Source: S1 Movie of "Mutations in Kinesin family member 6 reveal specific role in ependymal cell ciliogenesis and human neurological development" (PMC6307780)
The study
The authors found a KIF6 frameshift mutation in a child with intellectual disability. They made a comparable truncating mutation in mice (Kif6 p.G555fs) and study the brain ventricles and the ependymal cells, the multiciliated cells that line them. They also use zebrafish and Xenopus.

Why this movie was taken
It is the control recording for live imaging of the ventricle wall outside the body; a second movie shows a homozygous mutant. The caption gives the genotype as heterozygous, Kif6 p.G555fs/+; the text calls the control animals wild type or littermate controls, at postnatal day 21. The brain was freshly dissected in cold medium, cut into thin coronal slices, placed on a coverslip in PBS and filmed at the lateral ventricle wall. It is a single grey panel, bright field with oblique lighting (Keyence BZ-X800), with no fluorescent marker or dye. No clock or scale bar is printed; frame interval and scale are not stated.

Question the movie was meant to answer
In a control brain, what do the ependymal cell cilia on the ventricle wall do, and what happens in the fluid next to them?

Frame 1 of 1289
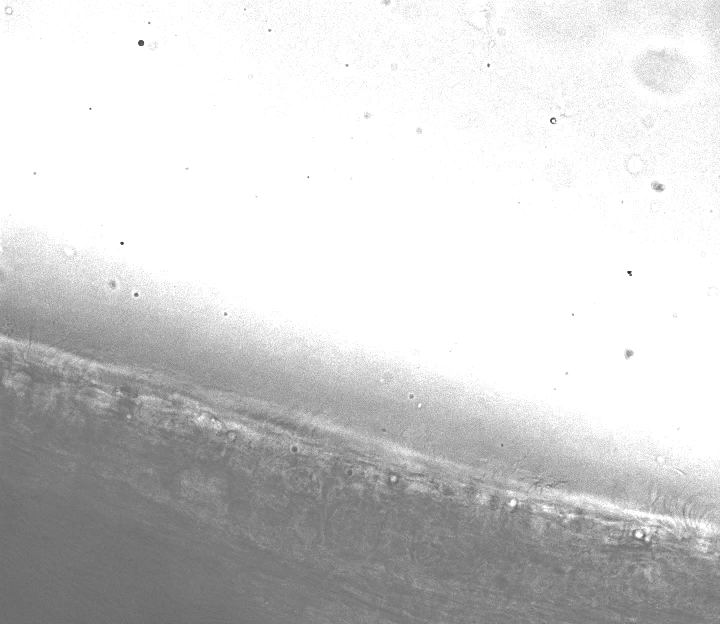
The lateral ventricle wall is lined by a single layer of ependymal cells, here seen edge-on in a live brain slice: the bright margin is their apical surface, with brain tissue beneath and PBS in place of cerebrospinal fluid above. In the mature mouse brain, each of these cells carries a tuft of motile cilia. Axonemal dynein slides the microtubule doublets to bend each cilium, and because basal bodies share an orientation within a cell and across neighbours, asymmetric strokes add up to directional flow close to the wall.

Kif6 encodes a kinesin, and this heterozygote, with one intact copy, sets the baseline for whether its cilia form, beat and move fluid; the homozygous mutant is judged against it.

The cilia have clearly been built: unlabelled, they show by refraction as fine curved hairs, a row of similarly bent ones at one end of the wall and a sparser tuft farther along. Elsewhere single cilia are not resolved, which may reflect focus or motion blur rather than absence. The shared curvature hints at coordinated beating, but one frame cannot show motion. Small particles, probably debris from slicing, are suspended in the fluid, and their paths near the wall will serve as flow tracers.

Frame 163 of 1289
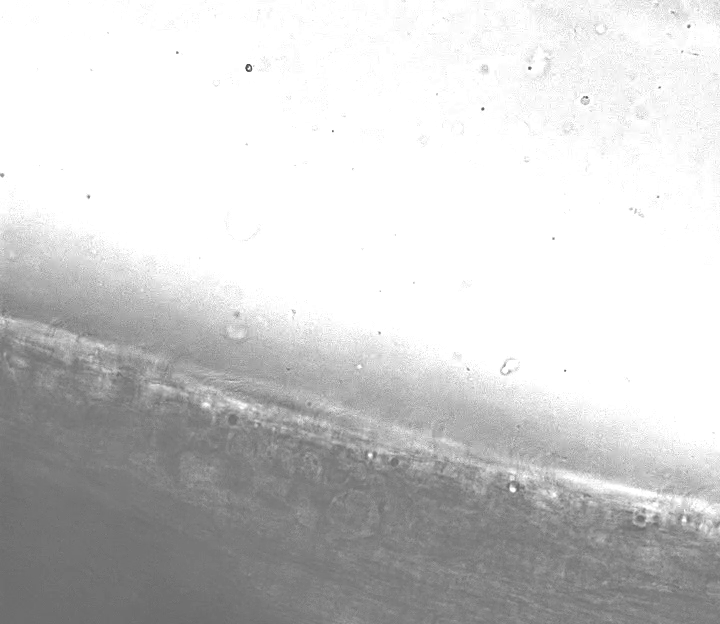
The ependymal cilia are beating. Each tuft takes up a new posture within three frames, while the cells beneath keep their places relative to one another. The evenly curved row at one end of the wall loses its shape and reappears at other angles, and the hairs beside the brightest stretch lie low, stand upright or splay. The slice drifts slowly toward the fluid, but that would carry the cilia along without rebending them, so dynein-driven beating is the likely cause. Rapid movement is confined to the ciliary layer and falls in separate patches spaced along the whole wall, as expected if each patch is one cell's tuft, or a few.

The fluid streams along the wall toward the end bearing the curved row. One ring-shaped body (frames 10 to 34) runs parallel to the surface, then turns away from it and slows to roughly half its speed as it leaves. Particles farther out share this oblique, outward course and move more slowly still. A stream that is fastest beside the cilia is what ciliary pumping predicts; a general bath current would be slowest at the wall. Bath drift may still contribute to the outward part.

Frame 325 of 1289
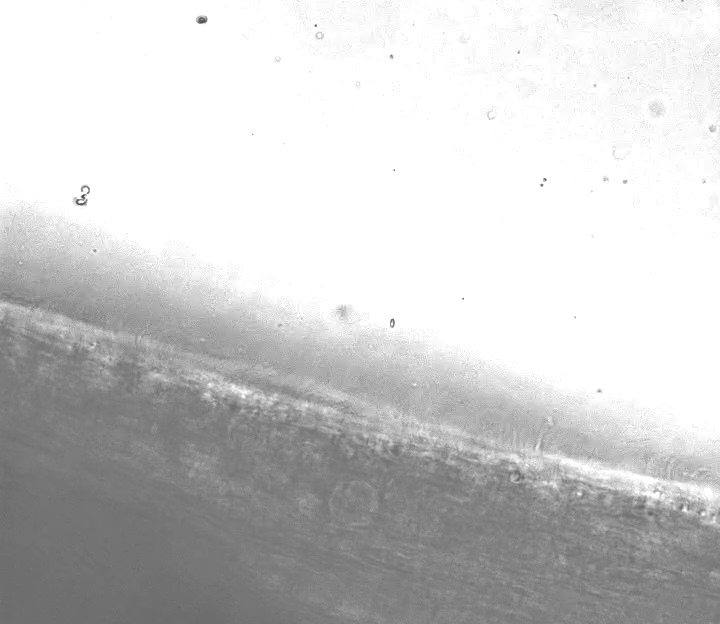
The ependymal cells keep their cilia beating, and the tuft beside the brightest stretch of wall now shows a rhythm. From about frame 256, looked at every third frame, it is mostly low, then upright, then low again, while the granules beneath it hold their places. The cycle therefore repeats every six frames or some whole fraction of that, so the true rate stays ambiguous. Such regularity fits dynein activity alternating between opposite sides of each axoneme. When low, the hairs lie over in the direction the fluid is moving.

Tufts are not all in the same posture at once: one can be upright while hairs at the near end of the wall are curved. That fits a phase difference between cells, but not necessarily a travelling wave. A beaded strand stands at the tuft in frame 325 and is absent three frames before and after, so it is more likely passing debris than a lasting attachment.

Particles, some ring- or bean-shaped and possibly red blood cells released by slicing, continue toward the end with the curved row. They move along the wall when close to it and turn outward farther away, more slowly, as flow driven from the ciliated surface would.

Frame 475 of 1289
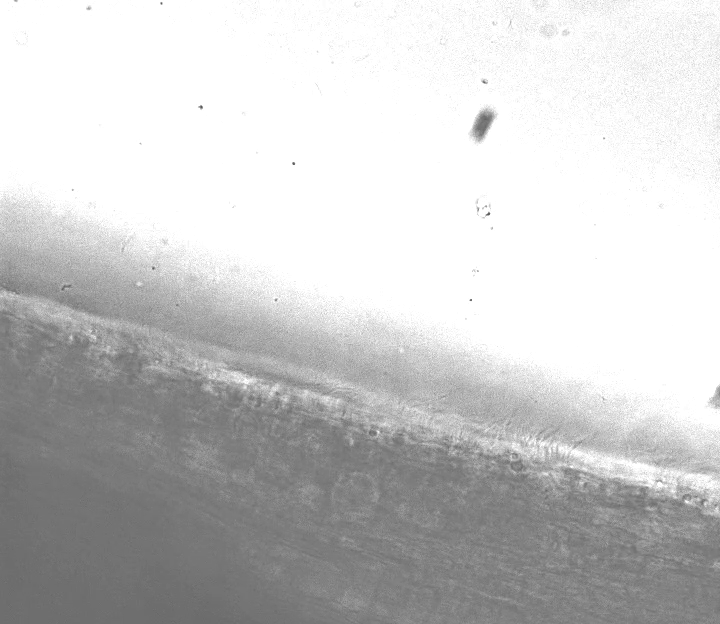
The ependymal cilia go on beating, and the tuft beside the brightest stretch of wall now shows how neighbouring cilia relate. It stands upright, leans, blurs low against the surface, rises and leans again. It ends as a comb of evenly spaced hairs whose posture grades along the row, some swept over and others nearly upright. Such a gradient is what hydrodynamic coupling between cilia on a common beat axis would give, so it fits a phase lag within the patch, though a travelling wave cannot be followed.

The strand with its small body had left the tuft by frame 328, carried off by beating or flow.

The stream keeps its direction, along the wall toward the end with the curved row and obliquely outward farther off. A large elongated body far from the surface can be followed toward the close: it rises outward slowly and its outline sharpens by degrees, so its earlier smear was defocus as it changed depth. Fine curved threads also appear free in the fluid, possibly cilia shed during slicing or tissue fibres. Flow near the wall again outpaces flow far out, which favours the cilia as its source over bath drift.

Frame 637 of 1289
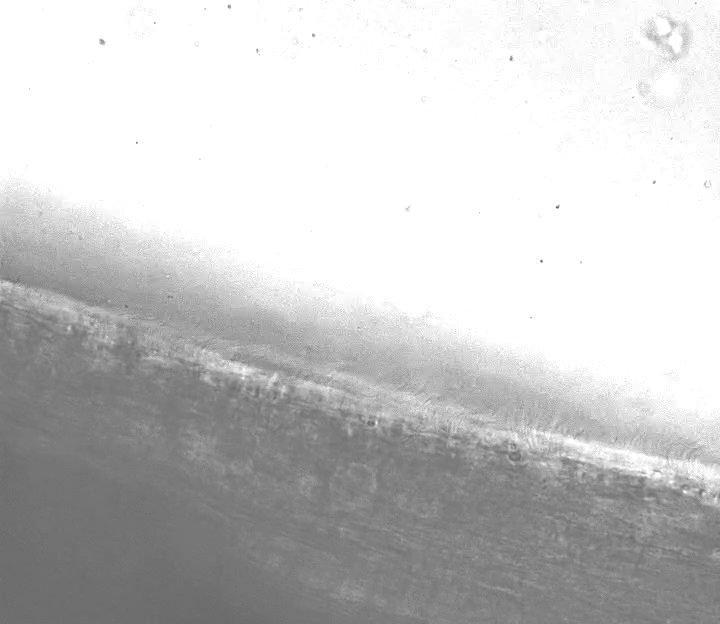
The ependymal cells keep their cilia beating, and more of the wall shows its cilia. The tuft beside the brightest stretch flattens from its comb-like posture, rises and splays, curves over, then stands nearly upright. Beyond it, where no hairs could be made out at the start of this interval, curved cilia repeatedly appear and change shape, ending as an evenly spaced row. Growth would be far too slow to explain this, so these cilia were already present and hidden by beat phase, blur or focus.

The upright tuft and curved row again fit different beat phases in neighbouring cells. Dynein consumes ATP with each stroke, so the cells are probably still supplying energy in the PBS.

Near-wall transport is strikingly fast. One body skimming just above the cilia (frames 478 to 487) covers roughly a cilium length or more per frame toward the end with the curved row, while a distant elongated body at the same moment covers about a fifth of that and heads obliquely outward. Speed that rises toward the ciliated surface points to the cilia as the pump. A uniform bath drift cannot produce it, though one may be added on top.

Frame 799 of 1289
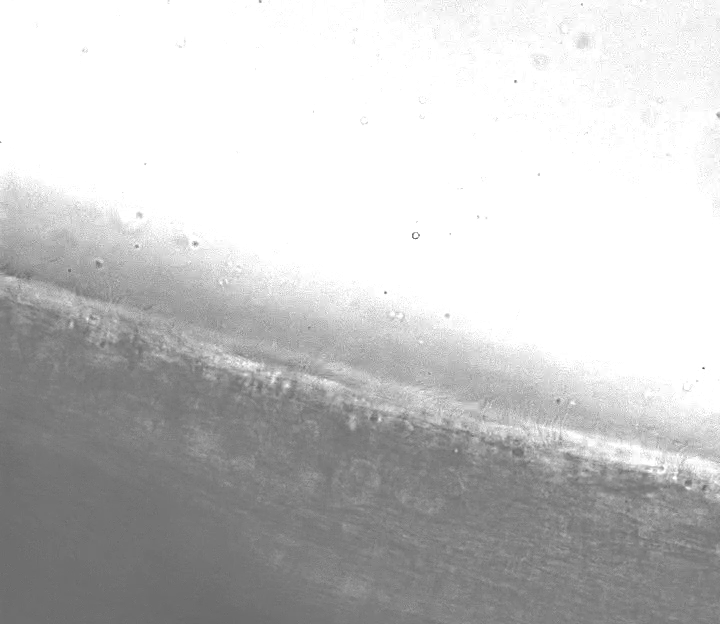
The ependymal cells sustain their beating, with no sign of rundown. Beside the brightest stretch of wall, the splayed, upright tuft curves over and leans, then returns to a few steep, separate hairs. The evenly curved row farther along loses its regular spacing, while short hairs show at the opposite end of the wall, where the surface had looked nearly smooth in most views. Rapid movement there has the same restless character as elsewhere, so ciliary activity is spread along the ependyma in patches, each resolved only in some beat phases or focal planes.

The fluid beside the cilia is continually renewed from that opposite end. Debris clumps, a pair of fine free threads and then a loose group of particles each pass through the near-wall layer toward the curved row, and none is seen to settle on the cilia. That fits a beating surface that keeps material moving. Bodies also blur and sharpen as they travel, so some change depth on the way. Farther from the wall the stream still turns outward and is slower, as when the wall itself drives it.

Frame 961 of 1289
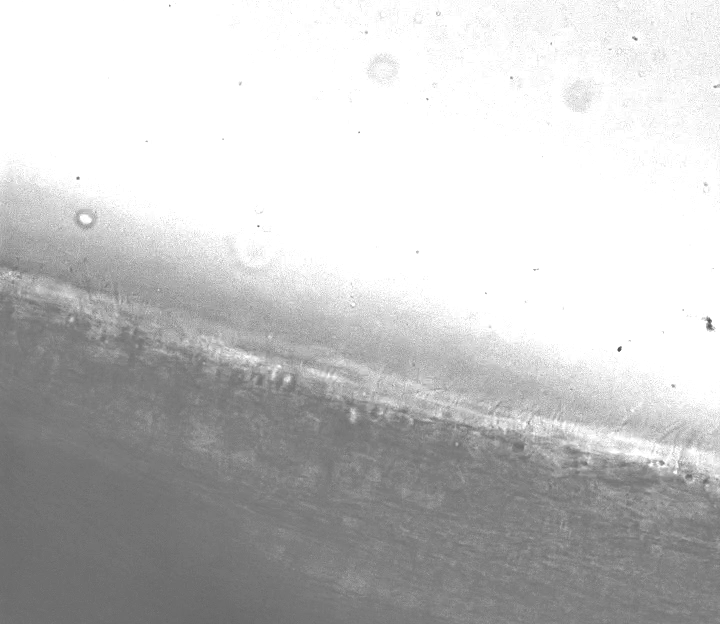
The ependymal cells keep their cilia beating, and the tuft beside the brightest stretch of wall gives a hint about the plane of the stroke. Its hairs go from steep to a fuller comb, then splay with some upright and others swept over, lie low, rise again and end short and leaning, while the granules beneath stay put. Individual hairs can splay to either side, but the tuft as a whole leans mostly downstream, the way the fluid moves, and seldom past upright the other way. The beat plane therefore probably runs at least partly along the wall and parallel to the flow, although effective and recovery strokes cannot be told apart.

In the row at the adjacent end of the wall, long curved hairs stand out by the close, while the first tuft looks short. This again fits different beat phases, or different depths of focus.

A round refractile body enters the near-wall fluid at the far, upstream end by the close, where none lay three frames earlier. Other particles and rings follow the same course, along the wall and then outward. Their numbers vary between views, so supply is uneven and does not measure ciliary output.

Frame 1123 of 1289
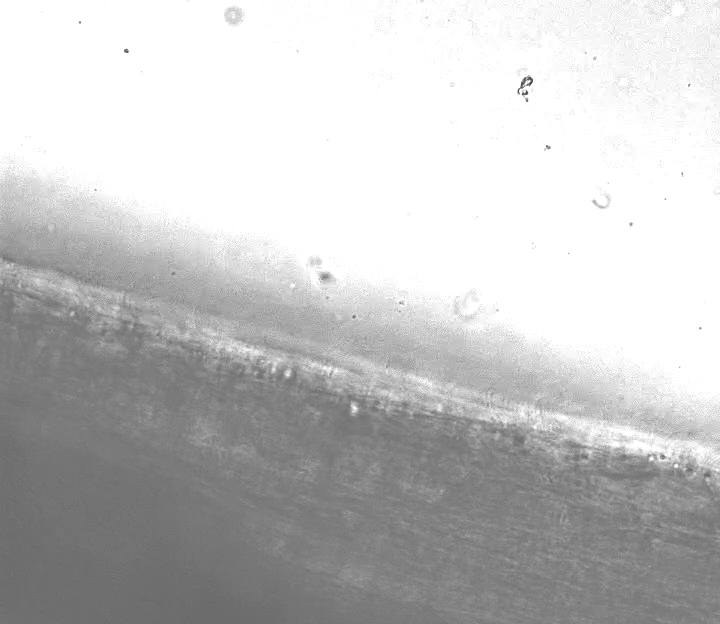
The ependymal cells keep beating, and the tuft beside the brightest stretch of wall shows how closely cilia in one patch move together. Its hairs splay, curl low and nearly vanish. Some then gather into a single steep strand, open into a comb of parallel curved hairs and end short and blurred against the surface. Crowded cilia with similarly oriented basal bodies probably draw together because moving fluid couples their strokes.

In the clearest views the strand and comb lean downstream, toward the end with the curved row, as this tuft has done before. A stroke biased along the flow would look like this, but the slower phase of an asymmetric beat is also easier to catch, so the lean does not identify the effective stroke. The low posture at the close is not evidence of stalling, since the tuft has repeatedly risen from it.

The near-wall fluid empties of most large bodies, then receives a new group of clumps and ring-shaped bodies from upstream. They travel toward the curved row as before, and fluid near the wall still moves faster than fluid far out, so the ciliated surface remains the likely driver.

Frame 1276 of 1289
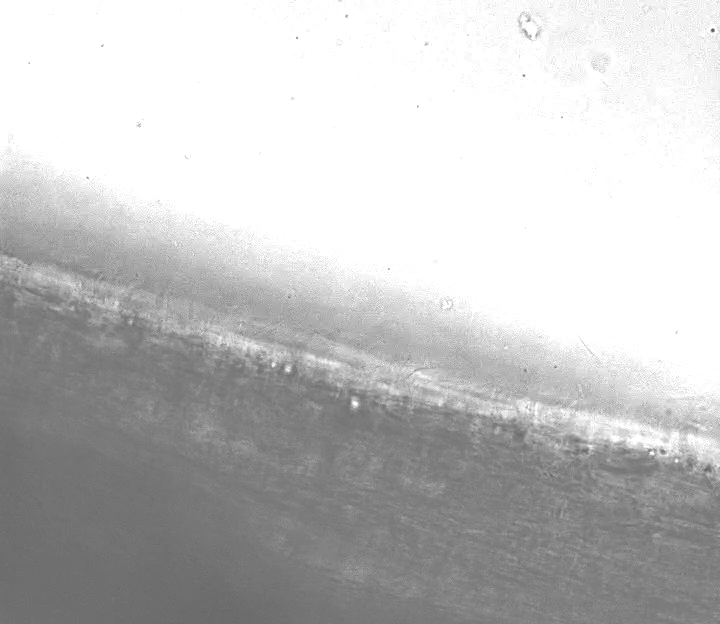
The ependymal cells are still beating their cilia near the end of the recording, so this control wall shows sustained motility with no visible rundown; rapid movement in the ciliary patches is as strong as before. The tuft beside the brightest stretch forms a dense comb, stands as sparser upright hairs, sweeps over into a curved row, then blurs low against the surface. At the close, fine hairs show at several other places along the wall, some swept nearly flat and one standing long and upright. From about frame 1274 the whole field, particles included, stands still, so this is a held picture and not the cilia stopping.

The near-wall fluid still streams toward the end with the curved row: a dark body beside the wall (frames 1234 to 1243) passes over the first tuft without sticking. A straight free thread is there at the close, perhaps a shed cilium or tissue fibre.

One intact Kif6 copy therefore supports motile cilia here. The stream keeps one direction and runs fastest along the ciliated surface, as cilia-driven flow predicts, though some added bath drift cannot be excluded.

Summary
Ependymal cells line the lateral ventricle with motile cilia. In such cells generally, dynein bends each axoneme, and shared basal body orientation lets many asymmetric strokes drive directional flow. Because no clock is given, times are frame numbers.

At frame 1, unlabelled cilia already stand as curved hairs on parts of the wall. They take up new postures within three frames while the cells beneath keep their relative places, which is best explained by beating. Rapid movement falls in separate patches along the whole wall, from the first interval to the last. The tuft beside the brightest stretch alternates between low and upright at about frames 256 to 325, is comb-like at 475, nearly upright at 637, short and leaning at 961, and low at 1123 and 1276. It leans mostly downstream. Particles stream along the wall toward the end with the curved row, then turn outward and slow. No rundown is visible, so the cells probably keep supplying ATP. The picture is held from about frame 1274, so the stillness at the close is not the cilia stopping.

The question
In this heterozygous control, ependymal cilia are present and beat repeatedly about fixed bases throughout (frames 1 to about 1273). The adjacent fluid flows in one constant direction, along the wall toward the end with the curved row. Near the wall it moves at least about twice as fast as some ten cilium lengths out, and one body just above the cilia (478 to 487) moved about five times faster than distant ones.

Flow that is fastest at the wall points to the cilia as its driver, since a bath current would be slowest there; added bath drift cannot be excluded. Speed in real units, absolute beat frequency, the effective stroke and the flow's anatomical direction remain unresolved. In other work, beads ran in straight paths over wild-type ventricle walls, and more slowly and tortuously over Kif6 p.G555fs walls (PMC10924229). One intact Kif6 copy is compatible with motility and flow here; this movie alone cannot show that motility requires Kif6.

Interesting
1. Patches appear to keep different rhythms. Seen at every third frame, the first tuft nearly alternates in several stretches, while the end row and another patch show other, slowly changing rhythms, and the first tuft and end row are not phase-locked. This argues against one wave spanning the wall, although graded postures (frame 475) may reflect coupling within a patch. Confidence is moderate for separate rhythms, low for a travelling wave. High-speed imaging with kymographs along the wall, repeated in more viscous medium, would test it.

2. Fine free threads appear in the fluid (475, 799, 1276). They could be cilia shed through slicing or stress, or tissue fibres. Confidence is low. Collecting the bath and staining for acetylated tubulin and axonemal dynein, with cilia counts before and after slicing, would separate these.

3. The wall shifts toward the fluid throughout, fast up to about frame 550 and then more slowly and fairly steadily. Tissue near the surface and deeper moves by nearly the same amount, so most of this is whole-slice movement, such as settling on the coverslip, with little room for swelling. Confidence is high for the drift, moderate for its being whole-slice. Tracking the slice's far edge and a mark on the coverslip would test it.

